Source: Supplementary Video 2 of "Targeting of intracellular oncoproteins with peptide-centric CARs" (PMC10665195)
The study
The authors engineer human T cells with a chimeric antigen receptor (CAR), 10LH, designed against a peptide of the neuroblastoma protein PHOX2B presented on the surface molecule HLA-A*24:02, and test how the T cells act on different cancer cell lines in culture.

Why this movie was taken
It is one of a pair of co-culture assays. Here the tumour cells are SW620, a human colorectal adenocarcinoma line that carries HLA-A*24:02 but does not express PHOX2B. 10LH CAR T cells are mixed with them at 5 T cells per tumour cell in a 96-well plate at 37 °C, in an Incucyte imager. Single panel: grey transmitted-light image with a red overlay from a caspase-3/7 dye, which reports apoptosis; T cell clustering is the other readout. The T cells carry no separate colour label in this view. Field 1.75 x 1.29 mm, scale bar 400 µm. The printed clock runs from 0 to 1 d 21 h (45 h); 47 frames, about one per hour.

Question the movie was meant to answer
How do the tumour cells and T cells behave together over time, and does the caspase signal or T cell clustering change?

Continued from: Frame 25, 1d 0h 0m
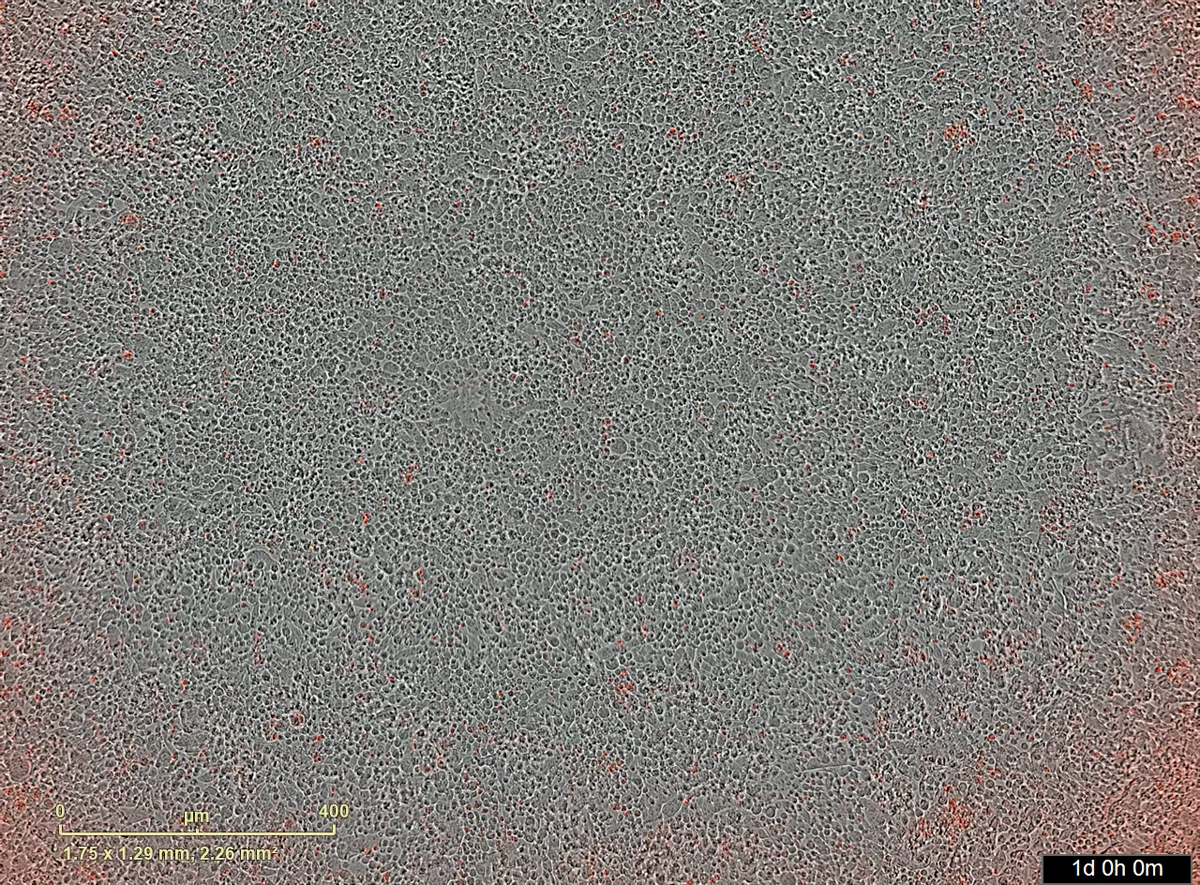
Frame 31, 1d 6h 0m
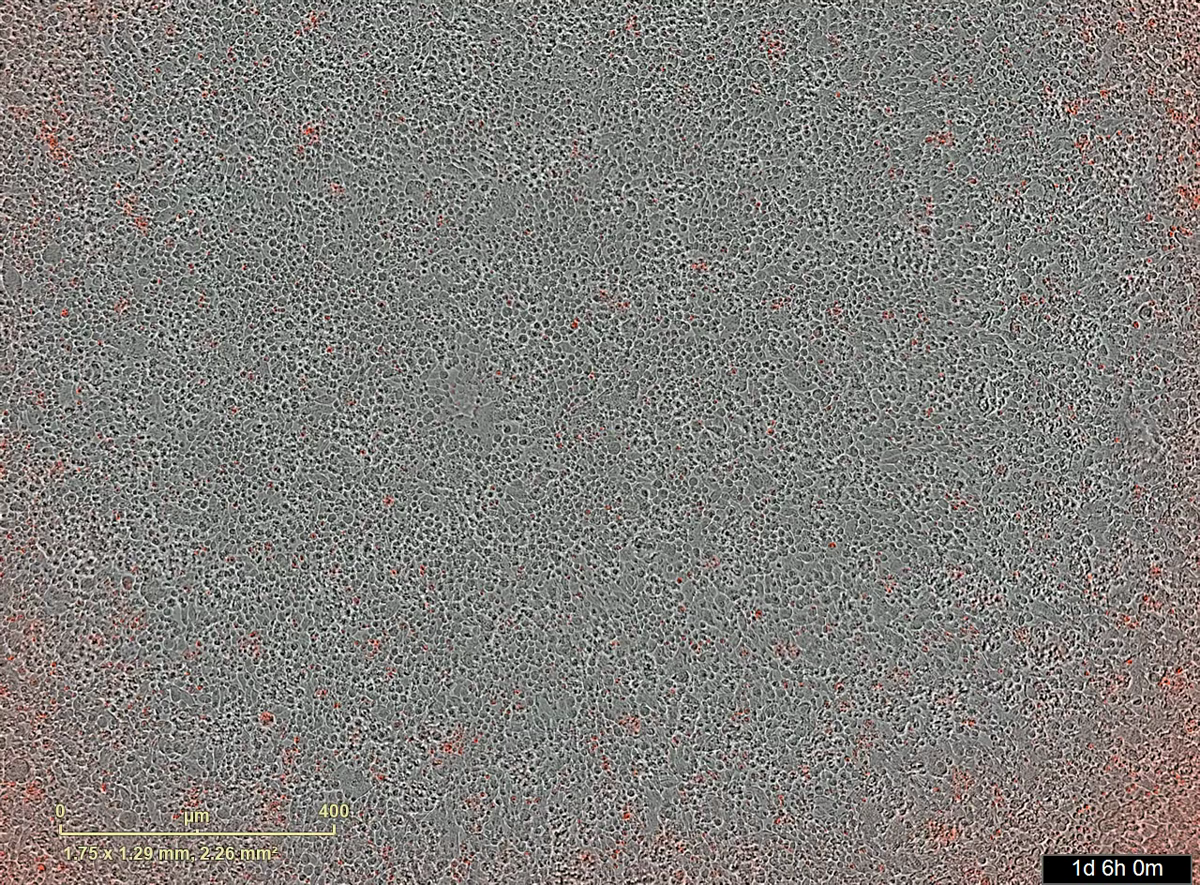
SW620 cells and 10LH T cells remain in stable coexistence through 30 h, with no late attack emerging. Broad, flat tumour cells persist between the small cells in many parts of the layer. A smooth, T-cell-poor spot near the middle also persists, but it has been in the same place since the gap there filled, so it says little about new growth. Toward the side with the most movement, rough patches rearrange and become somewhat more distinct without merging into large clusters. Local T cell motility and crowding by spreading or dividing tumour cells are probable causes, but neither can be tracked directly.

Caspase-3/7-positive material stays sparse and level, at about 0.3% of the central area. A few groups last all six hours, drifting by about 15-25 µm. A further group becomes distinct around 27 h and is still recognisable at 30 h. So slow clearance of dead remnants probably contributes to the signal, and each persisting spot need not mean fresh killing. Surrounding cells remain mostly negative, which again argues against strong CAR recognition, though not against occasional tumour-cell death.

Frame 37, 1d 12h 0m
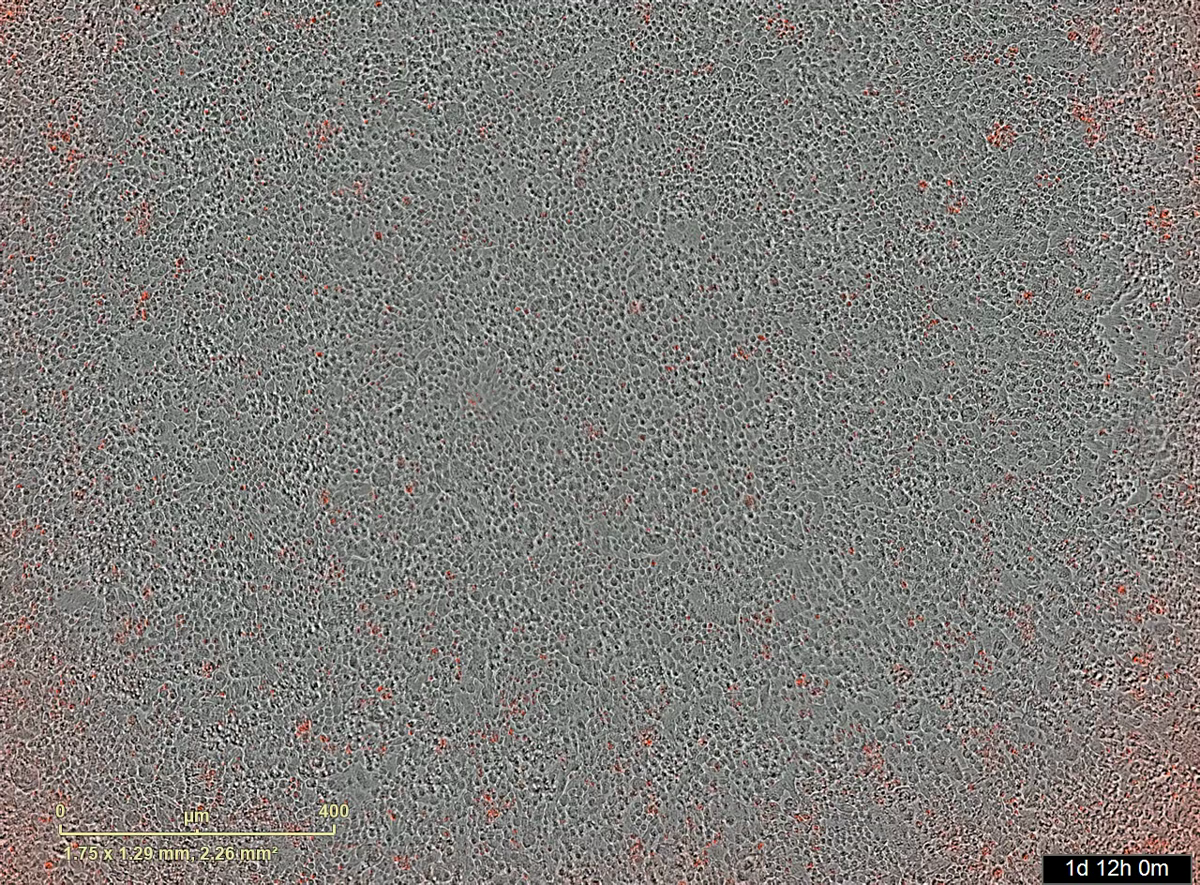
SW620 cells and 10LH T cells continue to coexist through 36 h, but they begin to sort into a patchier layer. Smooth areas of flat tumour cells with few T cells on them become more common from about 32 h, roughly doubling in area, while small cells crowd into the rough patches beside them. The tumour cells may be spreading or growing and displacing T cells, or the T cells may prefer one another; without labels these cannot be separated. The rough patches keep shifting and are still clear toward the well side, yet they do not merge into the large, dense clusters expected from CAR activation.

One smooth zone near the well side, roughly 100-150 µm long, is already forming at 33 h and has sharp, bright edges by 36 h. It looks like fan-shaped tumour cells spread flat against a crowded border. It contains only scattered caspase-3/7-positive spots, so killing is not the obvious cause.

Caspase-positive groups remain a minority, at roughly 0.3-0.4% of the central area. Two persist nearly in place, while another becomes brighter and more compact from about 34 h. That could reflect fresh death or gathered remnants, but not a spreading attack.

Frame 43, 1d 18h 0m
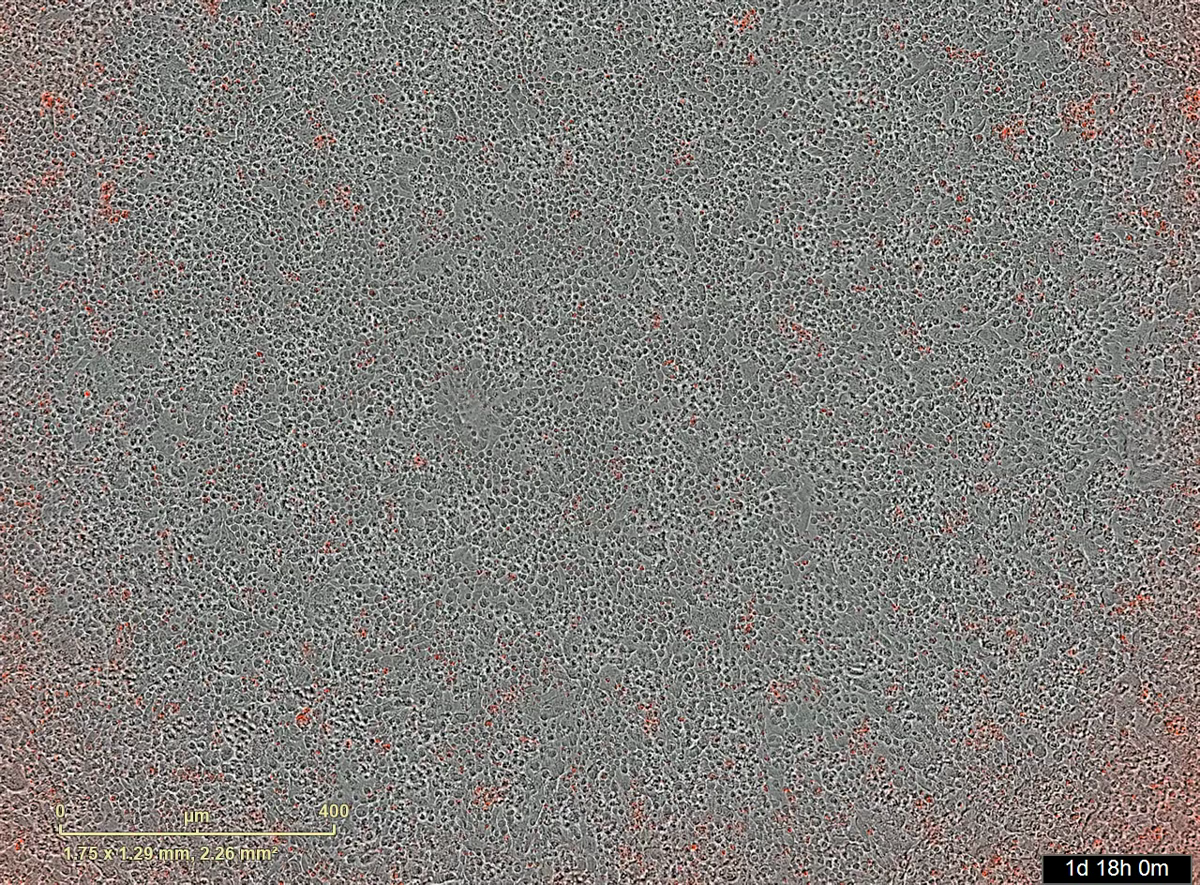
SW620 cells and 10LH T cells still coexist at 42 h, and the one local change worth watching did not become tumour loss. The smooth zone near the well side loses its bright edge within about an hour, but flat tumour cells with few T cells on them still occupy the spot several hours later. It was therefore a patch of spread tumour cells beside crowded small cells, not a bare hole or the start of a killing front. Elsewhere, broad and fan-shaped tumour islands persist, and smooth, T-cell-poor areas stay about as common as at 36 h. Small cells keep shuffling without building large clusters.

Several caspase-3/7-positive groups last all six hours, drifting by roughly 15-40 µm. The group that had become compact by 36 h is looser again, which fits jostled remnants better than a growing attack. The total signal creeps up only slightly, to about 0.45% of the central area, while the background glow is steady. Occasional new deaths probably add to slowly cleared debris; whether T cells or tumour cells are dying remains unresolved.

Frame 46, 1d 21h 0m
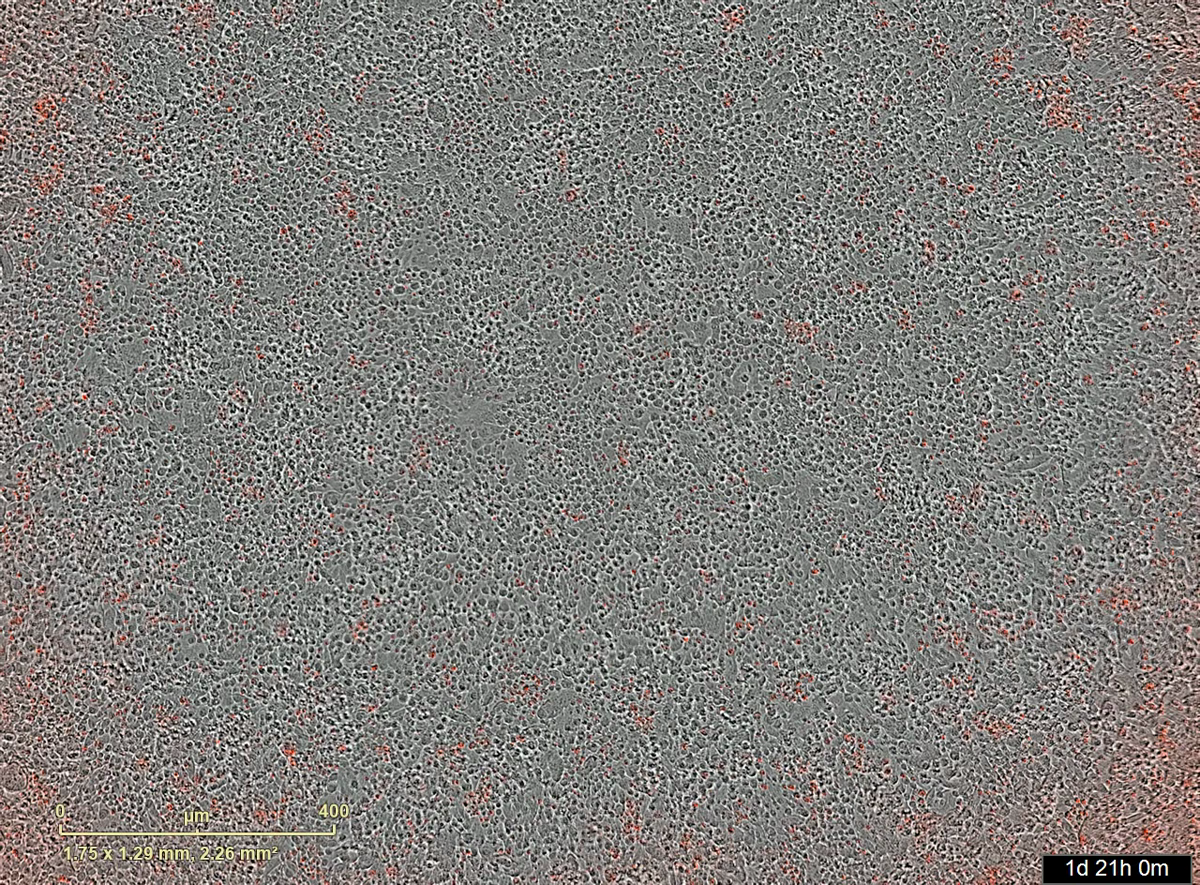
SW620 cells and 10LH T cells end the 45 h recording still coexisting, with no late attack. Broad or fan-shaped tumour cells remain in many places, and smooth areas with few T cells on them are a little more common than at 42 h. Small cells still shuffle locally without building large, dense clusters.

Caspase-3/7-positive material does rise in these last hours, from about 0.45% to 0.65% of the central area, roughly twice its level at 30 h but only a third of the early peak. Many groups stay nearly in place. One compact group holds still for an hour, then seems to move about 40 µm and a further 60-70 µm in the next two, suggesting that motile neighbours carry remnants in brief bouts, unless it faded and another appeared. No zone of death spreads from any group.

Overall, sharing HLA-A\*24:02 did not visibly trigger strong CAR activation in these PHOX2B-negative cells, as expected if 10LH needs its peptide. In the companion assay, PHOX2B-positive SKNAS targets do bring large caspase-positive clusters, so 10LH T cells can respond under these conditions. Occasional killing of SW620 cells cannot be ruled out; tumour cells alone and T cells alone would set the background death rate.

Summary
10LH should recognise a PHOX2B peptide held by HLA-A\*24:02; SW620 cells carry the HLA molecule but do not express PHOX2B. At 0-1 h, SW620 cells sit alone, singly and in small islands on open substrate. Small cells, probably the T cells, appear by 2 h and form a nearly continuous carpet by 3 h, so contact is widespread without needing recognition. Caspase-3/7-positive spots arrive with them and pulse, from about 0.8% of the central area at 3 h to about 1.9% at 6-7 h. The companion well with PHOX2B-positive SKNAS targets shows a similar early pulse, so it probably reflects T cell addition and T cell death rather than recognition.

The signal then falls to about 0.5% at 18 h and 0.3% at 23-31 h, and rises again to about 0.65% at 45 h, roughly a third of the early peak. Spots partly give way to small groups among mostly negative cells. Rough patches form, shift and loosen, and from about 32 h flat, T-cell-poor tumour areas become more common, but no large, dense clusters develop. No spreading clearance appears. Overall, the populations coexist, consistent with little CAR activation.

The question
T cells and SW620 cells remain a mixed layer, without mass tumour death or large T cell clusters; the 3, 18, 30 and 45 h frames show this. Caspase-3/7 signal goes from no distinct spots at 0 h through an early peak at 6-7 h to a low at 23-31 h, then a modest late increase. Background glow fades over the first day, but it is nearly steady during the late rise. In the companion SKNAS assay the signal does not fall away after the pulse: it climbs from about 15 h, reaches about 6% of the central area at 33 h, and gathers into clusters well over 100 µm across. The contrast supports dependence on the PHOX2B target, although the two tumour lines differ in other ways. Without a T cell label, the dying cells cannot be identified and weak killing cannot be excluded. SW620 cells alone would set the background death rate.

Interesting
1. Some caspase-positive groups are long-lived: a few can be followed for six hours or more, mostly moving 5-50 µm, and one group late in the movie seems to travel about 100 µm in two hours. Motile cells may carry and gather remnants, or single tumour cells may fragment. The persistence is clear, the cause uncertain. Labelling T cells and tumour nuclei separately and imaging every few minutes would distinguish these.

2. Smooth, flat areas with few small cells on them roughly double in extent between 30 h and 45 h. SW620 islands may be growing and displacing T cells, which would argue for healthy tumour cells. I am fairly sure of the change, less of the cause. The most constant such area, near the middle, lies over a gap with hazy cells already visible at 0 h; it may include a plate mark and should not count as evidence of survival. A tumour nuclear label would measure growth.

3. The late caspase increase could be slow T cell death without stimulation, crowding, or weak killing. Confidence in its cause is low. T cells alone, SW620 alone, and SW620 with CAR-negative T cells would separate these.

